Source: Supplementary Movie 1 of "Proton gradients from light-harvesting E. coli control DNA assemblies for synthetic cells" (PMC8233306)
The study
The authors engineer E. coli to overexpress xenorhodopsin, a light-driven proton pump carrying a fluorescent tag (GFP or mCherry; which one was used here is not stated). They test whether these bacteria can serve as light-controlled pH actuators for synthetic cell compartments such as droplets and giant unilamellar lipid vesicles (GUVs).

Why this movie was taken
It is an optical pH measurement in bulk solution, before encapsulation. The bacteria are mixed with GUVs and 50 µM pyranine, a pH-sensitive dye in the solution. Green is confocal fluorescence; pyranine excited at 488 nm is brighter when the pH is higher. White light is stated to be given for 5 min after 10, 25 and 40 min. The film opens with a title card, then shows one panel with a clock in minutes; the last frame reads 85 min, so it is unsure how the stated light periods map onto the whole clock. The frame interval is not stated. Scale bar 100 µm.

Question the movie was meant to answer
Does the pyranine signal of the surrounding solution change over time under light-dark cycles, and if so, when and how?

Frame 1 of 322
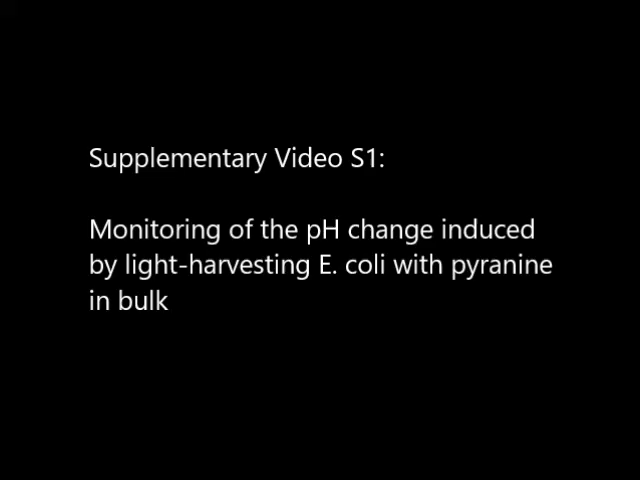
The system is a suspension of E. coli whose inner membranes carry overexpressed xenorhodopsin, mixed with lipid vesicles (GUVs) in a pyranine solution. From other work, xenorhodopsin is an inward proton pump: a photon isomerises its retinal, and the resulting photocycle moves a proton from the periplasmic side into the cytoplasm. Small ions pass through outer-membrane porins, so many cells pumping together should draw protons from the shared medium and raise its pH. Pyranine has a pKa near 7.3 and crosses membranes poorly, so it should report mainly the solution outside the cells; losing its proton makes it brighter under 488 nm excitation. In darkness, proton leak, respiratory export and acidic metabolic products should push the medium back toward lower pH, at rates set by its buffering. The GUVs are not yet enclosing the bacteria, so this tests the bulk response first.

The experiment asks whether pyranine brightens during light and dims in the dark. Bleaching could dim it independently of pH, a GFP tag would add cell-bound signal, and the 488 nm scan might itself drive some pumping.

This frame is only the title card, naming a light-harvesting E. coli pH measurement in bulk, so it gives no cells, dye signal or starting pH.

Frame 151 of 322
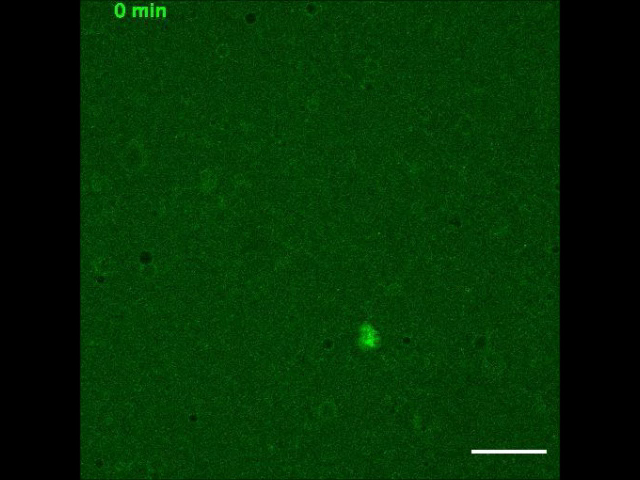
At the clock's zero, before the first stated light period, the suspension is at its starting state: the medium gives a dim, nearly even pyranine signal. That fits a solution in which much of the dye is still protonated, with metabolism and leak setting the pH and little pumping expected. Brightness at a single excitation cannot give an absolute pH, though, so this is only the reference level for later changes. The evenness is expected, because protons and buffer mix quickly around dispersed cells.

Small dark discs, roughly 10–15 µm across, are probably GUVs whose membranes keep pyranine out, which supports the dye reporting the outside solution. Faint rings, the largest about 35 µm across, have a rim slightly brighter than the medium and a lumen close to it or a little darker. They are probably vesicles too, either leaky or out of focus, with a rim lit by labelled lipid or bound dye. One bright clump about 30 µm wide is far larger than a bacterium. It could be aggregated cells with a GFP tag or lipid holding dye, so it should not be read as a local pH rise. Single bacteria are not clearly resolved.

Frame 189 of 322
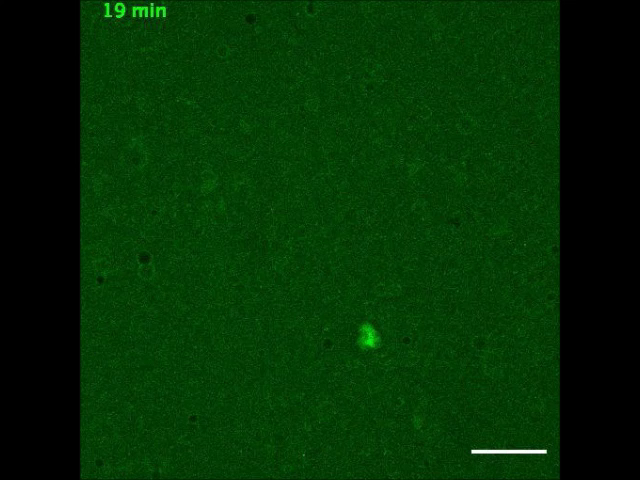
The suspension stays close to its starting proton balance: pyranine in the medium ends at 19 min where it began, even though this spans the stated 10–15 min light period. If the cells were lit then, xenorhodopsin's net proton uptake was too small to register. Buffering, leak back out of the cells or respiratory export could each be absorbing it. The light schedule may also not match this clock, so this is not evidence that the pump fails.

The medium sags by about 5% over the first 10 min and recovers by 19 min, and the bright clump changes by almost the same share. That shared scaling is what slow drift in excitation or detection would give, so the sag need not be a pH change, and the recovery argues against heavy bleaching. The dark vesicles stay dark inside for 19 min, supporting the view that their membranes exclude the dye. The clump and the faint rings keep their places, as settled material would.

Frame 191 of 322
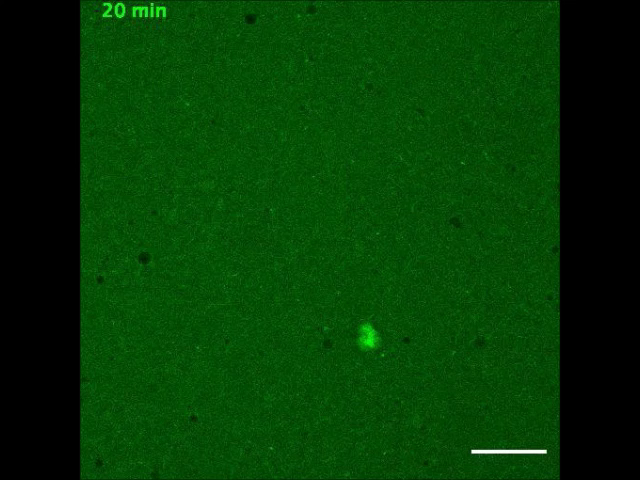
The medium has probably lost protons: pyranine brightens by about 25% across the whole field between 19 and 20 min, the first clear rise in the movie. An even rise is what many dispersed cells pumping protons inward would give, since the shared solution mixes quickly. Vesicle interiors gain far less than the medium, so the added signal comes mainly from dye outside them and not from stray light spread over the image.

The speed needs caution. A bulk pH shift built by pumping against buffer should grow over minutes, yet this appears within one clock minute. Imaging may have paused during illumination without the clock counting it, which would weaken my earlier assumption that the light period had already passed by 19 min. Part of the step could also be optical: the faint rings almost vanish while small dark vesicles and sharp specks appear, so the focal plane probably shifted. A general change in excitation or detection is less likely, because the unsaturated clump brightens by only about 14%, roughly the same added signal as the medium on top of a steadier source of its own. A later fall in darkness would favour pumping.

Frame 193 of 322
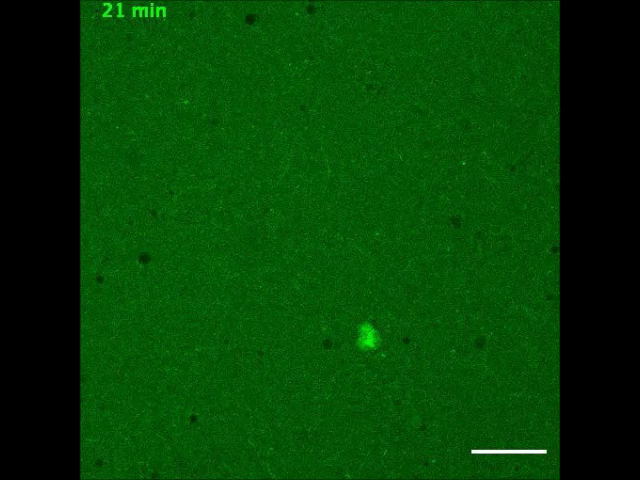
The medium probably keeps losing protons: pyranine brightens by a further 11% or so between 20 and 21 min, again across the field and by a little over half the previous step. If this is pH, uptake by the cells still exceeds leak, respiratory export and acid release, so the solution has not begun to re-acidify. A second rise in the same direction fits a progressive shift better than a single jump, though two steps cannot establish a rate. Sustained inward pumping also needs charge balance, probably by potassium leaving the cells or other ion flow, because the imported positive charge opposes further uptake.

The larger vesicles stay in place and dark inside, so the gain comes mainly from dye in the outer solution. The set of small vesicles and specks that appeared at 20 min changes little in this step, so refocusing explains this gain less well than the first. Whether the cells are illuminated now cannot be seen, so the link to light remains a guess.

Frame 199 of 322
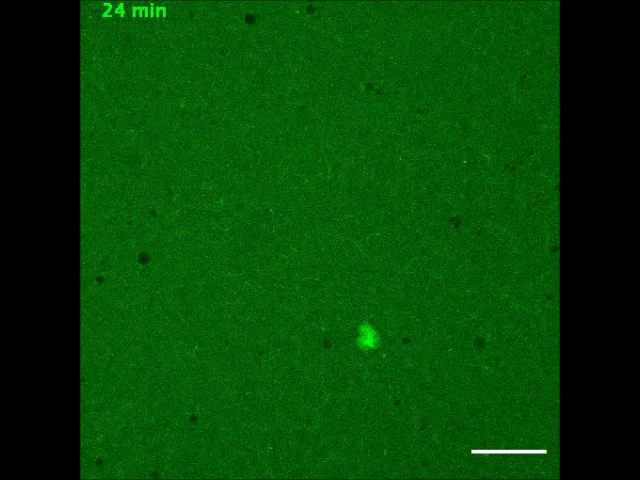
The medium seems to be settling at a higher pH: pyranine gains only about 6% between 21 and 24 min, spread over the whole field and in shrinking steps. The total rise is now nearly 50% over the dim state, about half of it gained by 20 min and about four fifths by 21 min. A fast rise that then flattens fits proton uptake approaching balance with leak and respiratory export, as the growing membrane potential and proton gradient oppose further pumping. Pumping that has stopped, with protons returning too slowly to see, would not by itself give the continuing small gains.

The signal does not fall, so the medium shows no re-acidification yet. If the cells have been dark since 15 min, as the stated schedule implies, this continuing rise is hard to assign to xenorhodopsin, so a clock offset is possible. The larger vesicles stay in place and dark inside, so their membranes still exclude the dye. The visible small vesicles and specks stay much the same, so a focus shift does not readily explain the slow gain.

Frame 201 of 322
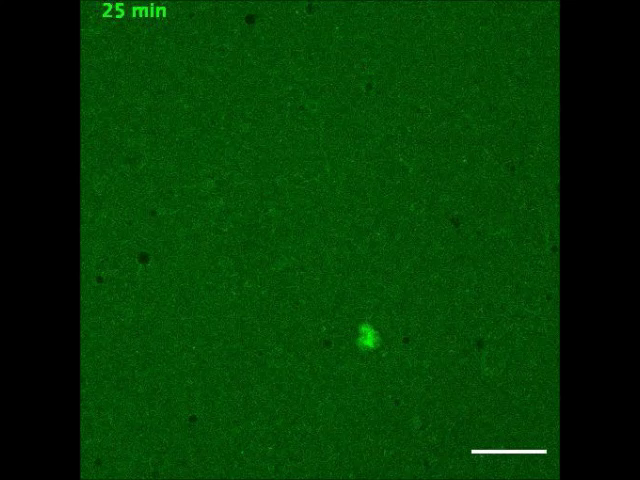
The medium has probably regained protons: pyranine dims by about 16% across the whole field between 24 and 25 min, undoing about half of the earlier rise. The bright state lasted from about 20 to 24 min, five images a minute apart. That matches the length of one 5 min light period, so xenorhodopsin uptake followed by leak, respiratory export and acid release would fit, if the clock is offset. Taken literally, though, the stated schedule starts the second light period about now, when pumping should brighten the dye.

The reversal argues against bleaching as the main cause, since bleached dye could not have produced the earlier rise. It also argues against a change in excitation or detection, because the clump falls by only about 9%, not by the same share as the medium. However, faint rings begin to return while some specks and small vesicles weaken, so the focal plane probably starts to shift back and may add to the step. Repetition in later cycles would help decide.

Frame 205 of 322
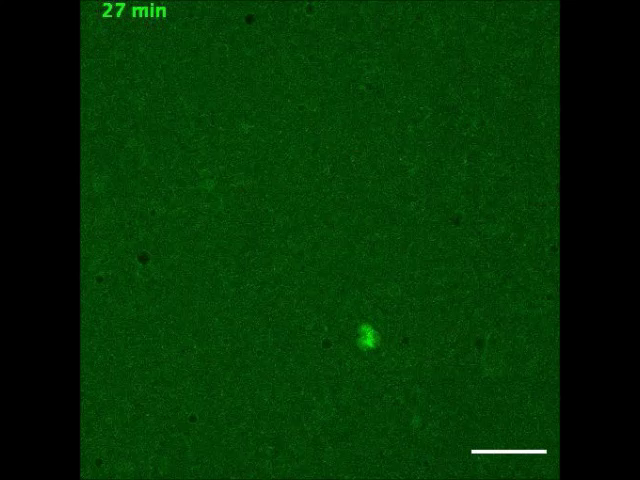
The medium probably keeps regaining protons: pyranine dims from 25 to 26 min and again by 27 min, by about 14% in all and across the whole field, which brings it most of the way back to the dim state. The return therefore takes a few minutes. Such a decline suits protons leaking out of the cells, helped by respiratory export and acid release, working against the buffer once inward pumping stops or weakens.

If the stated second light period really began at 25 min, however, this is the wrong direction for xenorhodopsin uptake. That leaves a clock offset, with the cells now in darkness, as a guess rather than something the movie shows.

The clump dims too, losing at least as much signal as the medium but a smaller share of its own, about 10%. It is therefore not fixed or saturated; it probably combines a steadier source of its own with dye from the surrounding solution. Several small vesicles become harder to see and the faint rings strengthen over the same two minutes, so the focal plane probably drifts back and could add to the fall.

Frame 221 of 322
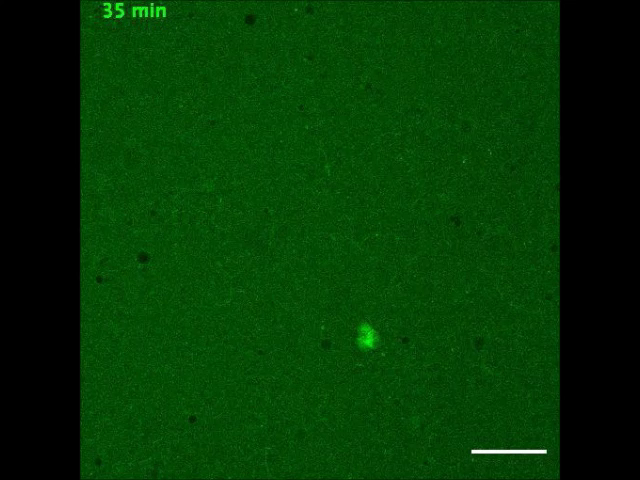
The medium probably loses protons a second time: pyranine, after slipping a few percent to a nearly flat dim level by about 30 min, brightens by about 17% across the field between 34 and 35 min. The flat stretch suggests leak, respiratory export and buffering had reached a new balance, with no steady fall of the kind continued bleaching would give.

The two rises are 15 min apart, the spacing of the stated light periods. A clock offset of about 10 min would place both rises at light onset, so my literal reading that light began at 25 min now looks unlikely. Repetition strengthens the case for xenorhodopsin drawing protons into the cells, although the light itself is not shown.

Larger vesicles stay dark inside, which argues against stray light simply adding signal everywhere, and the clump gains only about 8%, which argues against a general change in detection. The faint rings again fade while the same small dark vesicles reappear as in the first rise, so the focal plane probably shifts at each onset and could contribute to this step.

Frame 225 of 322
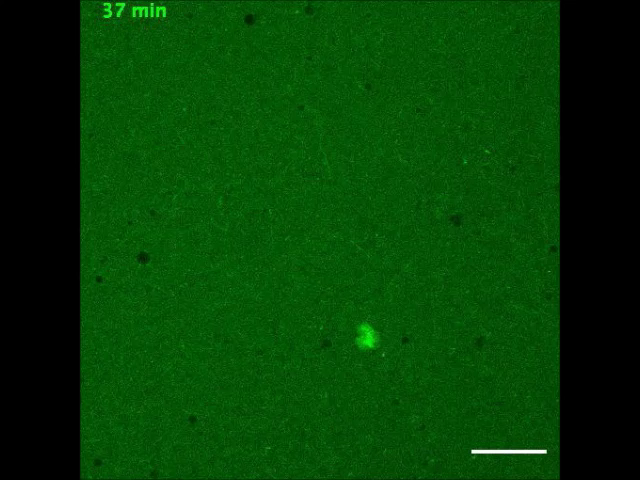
The medium probably keeps losing protons: pyranine brightens in two further, shrinking steps, about 9% from 35 to 36 and 5% to 37 min, across the whole field. This second rise therefore builds over at least two to three minutes, with more than half of its gain so far coming after the first bright image. A gradual climb is what many cells would produce by drawing protons from a shared, buffered solution, with xenorhodopsin uptake still outpacing leak, respiratory export and acid release. It has not yet flattened, so the opposing membrane potential and proton gradient have probably not halted net uptake.

The larger vesicles keep their place and dark interiors while the dye around them brightens. The small dark vesicles that appeared at 35 min sharpen a little more by 36 min, so refocusing may contribute to that step. A slow drift in excitation or detection fits less well, because the clump brightens by a smaller share than the medium. If light began near 35 min, as the offset guess implies, a fall should follow around 40 min.

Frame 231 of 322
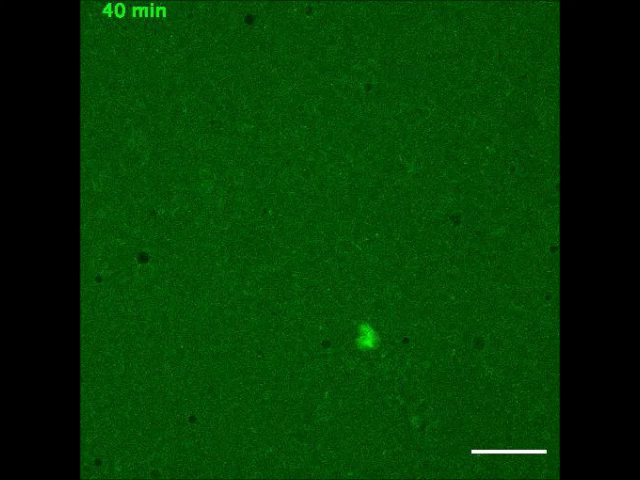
The medium has probably begun to regain protons for a second time. Pyranine brightens by a further 7% or so from 37 to 39 min, then dims by about 14% across the whole field by 40 min. The fall comes when the offset guess predicted, so both bright states have lasted about 5 min, one light period. Taken literally, the stated schedule would start light now and predict the opposite change.

When xenorhodopsin stops pumping, the inside-positive contribution it built up and the inward-loaded protons should drive efflux at once, while respiration and acid release add to it. The quickest loss would then come first, which could explain why the drop within one minute undoes about three minutes of gains.

The larger vesicles stay dark and in place through the drop. The clump loses about as much signal as the medium but only half the share, around 7%, so a general loss of excitation or detection is unlikely. Faint rings begin to strengthen and small dark vesicles to weaken, so a focus shift may add to the step. If the pattern holds, the next rise should come near 50 min.

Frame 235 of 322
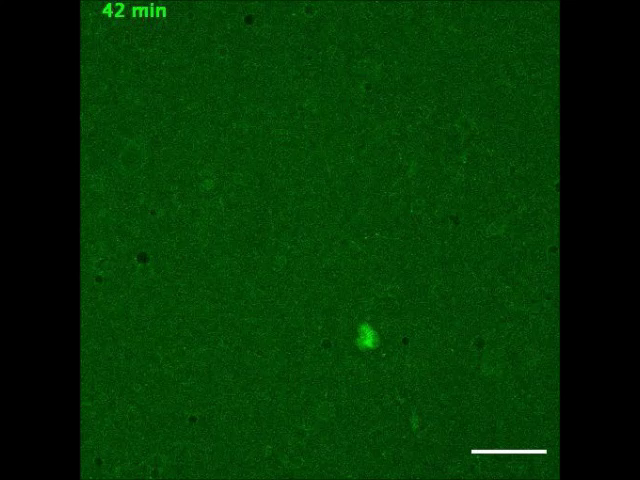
The medium probably keeps regaining protons: pyranine dims across the whole field from 40 to 41 min and again by 42 min, by about 10% in all. This second decline therefore lasts for minutes, like the one after 25 min, as expected if protons leave the cells by leak and respiratory export and are partly absorbed by buffer once inward pumping stops. The repeat makes a chance dip less likely. If the cells were lit from 40 min, as the schedule reads literally, xenorhodopsin uptake should oppose this fall, so the clock-offset guess gains support, though the light is still not shown.

The larger vesicles stay in place and dark inside, and the clump loses a somewhat smaller share than the medium. Faint rings and patches strengthen while some small dark vesicles fade, back to the pattern of the earlier dim states. Dimmer surrounding dye could unmask dye-holding or lipid-rich vesicles, but the return of the same small vesicles and specks only in bright states points to a focal plane that shifts with each cycle. It moves back over the same minutes as the dimming, so it may contribute to this decline.

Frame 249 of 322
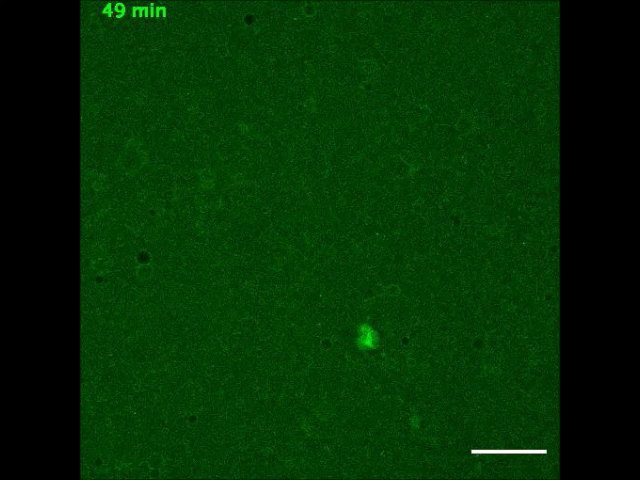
The medium drifts back toward its dark level: pyranine dims by a further 10% between 42 and 49 min, in steps so small that neighbouring frames hardly differ, and shows no rise. The fast loss of signal came at 40 min and a slow tail follows. Proton efflux weakening as the gradient left by pumping runs down could give such a tail, with respiratory export and acid release then roughly balanced by leak and buffer. However, the clump dims by nearly the same share, about 9%, as in the slow drift before the first rise, so much of this tail may be a slow change in excitation or detection, or bleaching, and not pH.

The interval also tests the clock. Light from 40 to 45 min, read literally, should have driven xenorhodopsin uptake and brightened the dye, yet it dimmed throughout, so the guess of a roughly 10 min offset gains support.

The larger vesicles stay dark and in place, so they still exclude the dye, and the faint rings hold steady. A rise near 50 min is the next test.

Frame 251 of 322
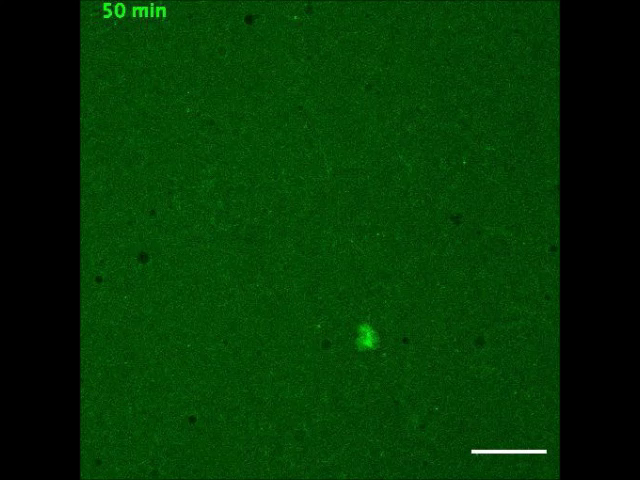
The medium probably loses protons a third time: pyranine brightens across the whole field between 49 and 50 min, when the roughly 10 min clock offset predicted. Rises at about 20, 35 and 50 min repeat the 15 min spacing of the stated light periods, so an external cycle, most simply the light, very likely drives them. Renewed xenorhodopsin uptake fits, and would mean the cells can still pump after two rounds of loading and efflux. Recovery from the dim state also shows that bleaching was not its main cause.

Timing alone does not prove pumping. The faint ring beside a large dark vesicle vanishes while small dark vesicles and specks sharpen, as in earlier rises, so the focal plane probably shifts with each cycle. Lamp warming could do this, which is a guess. Larger vesicles stay dark inside, arguing against stray light. The rise is again fast for a buffered solution, and illuminated cells without the pump would be the deciding control.

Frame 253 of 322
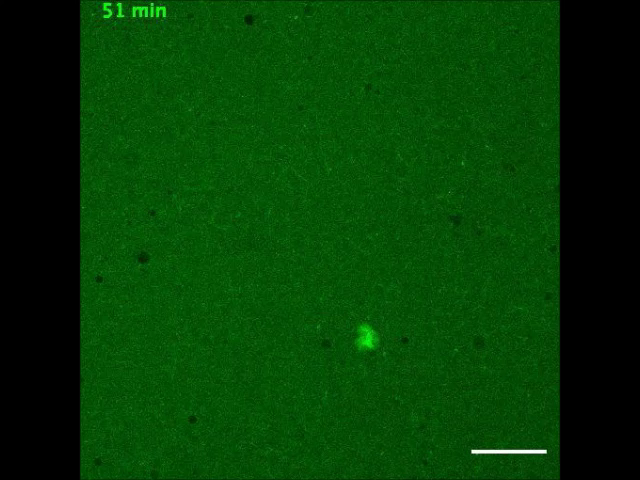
The medium probably keeps losing protons in this third cycle: pyranine brightens by another 12% or so across the whole field between 50 and 51 min, nearly as large a gain as the first step. The two earlier rises also went on after their onset. Continued xenorhodopsin uptake against buffer, leak and respiratory export would give such a climb, although two frames cannot give a rate.

The larger vesicles keep their place and dark interiors while the dye around them brightens. The small dark vesicles that reappeared at 50 min change little now, so refocusing explains this step less well than the one at 50 min. The clump brightens too, adding at least as much signal as the medium but a smaller share of its own, about 9%. That fits an aggregate with a steady signal of its own seen together with dye from the solution around it, and argues against a drift in excitation or detection, which should raise both by the same share. If the cycle repeats, the fall should come near 55 min.

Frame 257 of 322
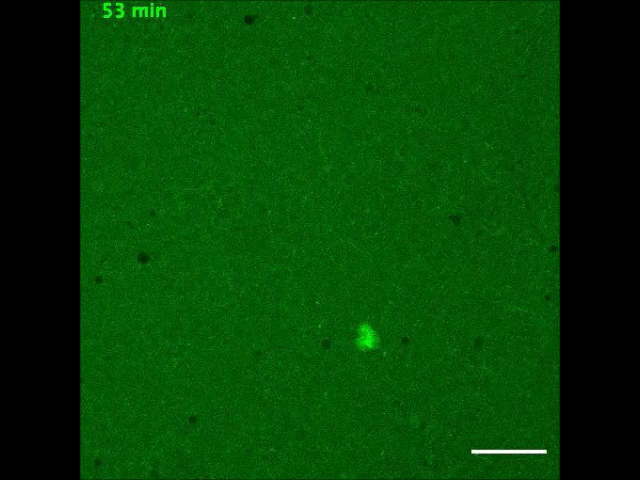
The medium probably keeps losing protons through this third cycle: pyranine brightens modestly across the whole field between 51 and 52 min and, at most, slightly more by 53 min. The rise has now lasted about three minutes after its onset, like the second one, so the cells appear able to repeat net uptake with little obvious loss of capacity. If xenorhodopsin is responsible, the imported protons must be absorbed by cytoplasmic buffers such as proteins and phosphates, or pumped back out. That loading, together with the opposing membrane potential, could explain the smaller later gains. The cytoplasm itself is not measured here, so this is a guess.

The larger vesicles stay in place and dark inside, so the gain still comes mainly from the outer dye. Small vesicles and specks come and go, so slight focus drift could contribute. No fall is visible yet, consistent with the drop expected near 55 min.

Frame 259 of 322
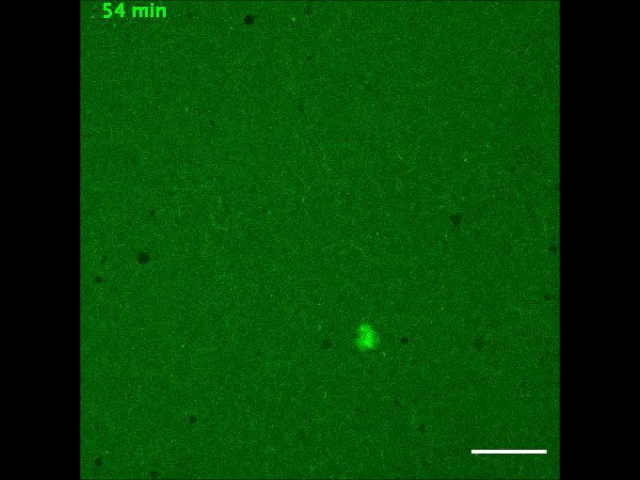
The medium holds its raised pH near the end of the third bright period: pyranine shows no clear change between 53 and 54 min, neither rising further nor beginning to fall. Most of this cycle's gain therefore came in its first two to three minutes. If xenorhodopsin is still being driven, its proton uptake is now probably close to balance with leak, respiratory export and buffering, as the opposing membrane potential and proton gradient build. A small continuing gain could be too slight to see in one minute, so a true plateau is not established.

The larger vesicles stay in place and dark inside. Some small ones sharpen while others, including one beside the clump, fade, even though the medium's signal is steady. Slight focus drift or vesicle movement can therefore occur without changing the bulk pyranine signal, which modestly weakens refocusing as the cause of the larger steps. The fall expected near 55 min has not started.

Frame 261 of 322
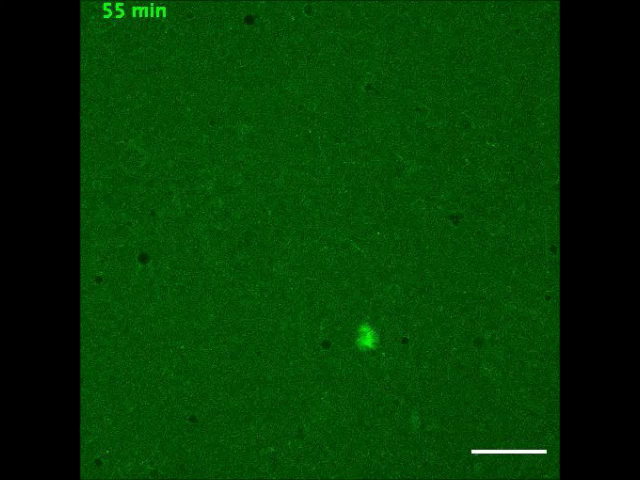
The medium probably regains protons for a third time: pyranine dims by about 13% across the whole field between 54 and 55 min, on the schedule the offset guess predicted. Falls near 25, 40 and 55 min now follow rises near 20, 35 and 50 min, so each bright state lasts about one 5 min light period. Such reversibility suggests that the cells hold the protons taken up under xenorhodopsin only temporarily. When pumping stops, leak and respiratory export can return them, with the quickest loss first.

The larger vesicles stay in place and dark inside, so the loss of signal is again mainly in the outer dye. The clump loses nearly as much signal as the medium but a much smaller share, about 6%, which argues against a general loss of excitation or detection. However, faint patches return and several small vesicles weaken, as in earlier falls, so a focus shift tied to each light change probably accompanies the dimming and may add to it.

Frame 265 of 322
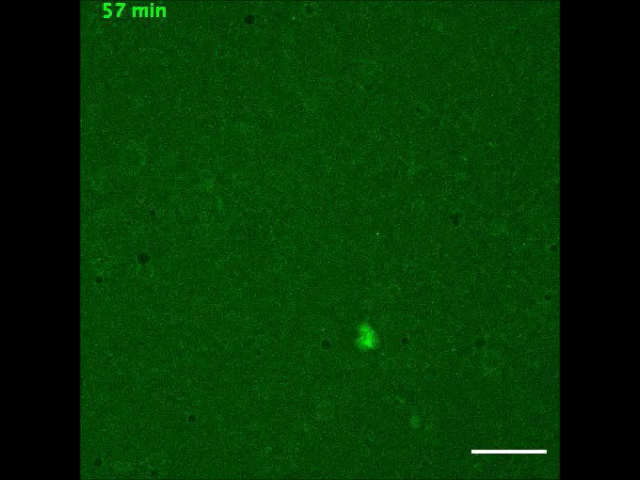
The medium probably keeps regaining protons: pyranine dims from 55 to 56 min and again by 57 min, across the whole field. All three declines now continue for at least two minutes after their onset. Such a tail is expected if protons leave the cells by leak and respiratory export once xenorhodopsin stops pumping, while buffer in the medium absorbs some of them. The shared solution shows no local source, as fast mixing around dispersed cells would predict.

The faint ring beside a large dark vesicle returns, a small vesicle nearly vanishes and the clump's lobes look clearer, so the focal plane probably drifts back over the same minutes. Pyranine fills the solution evenly, so a small focus shift should barely alter its signal deep in the liquid, but it could near the glass, where settled vesicles probably lie. Proton return remains the better explanation, with drift possibly adding to the tail.

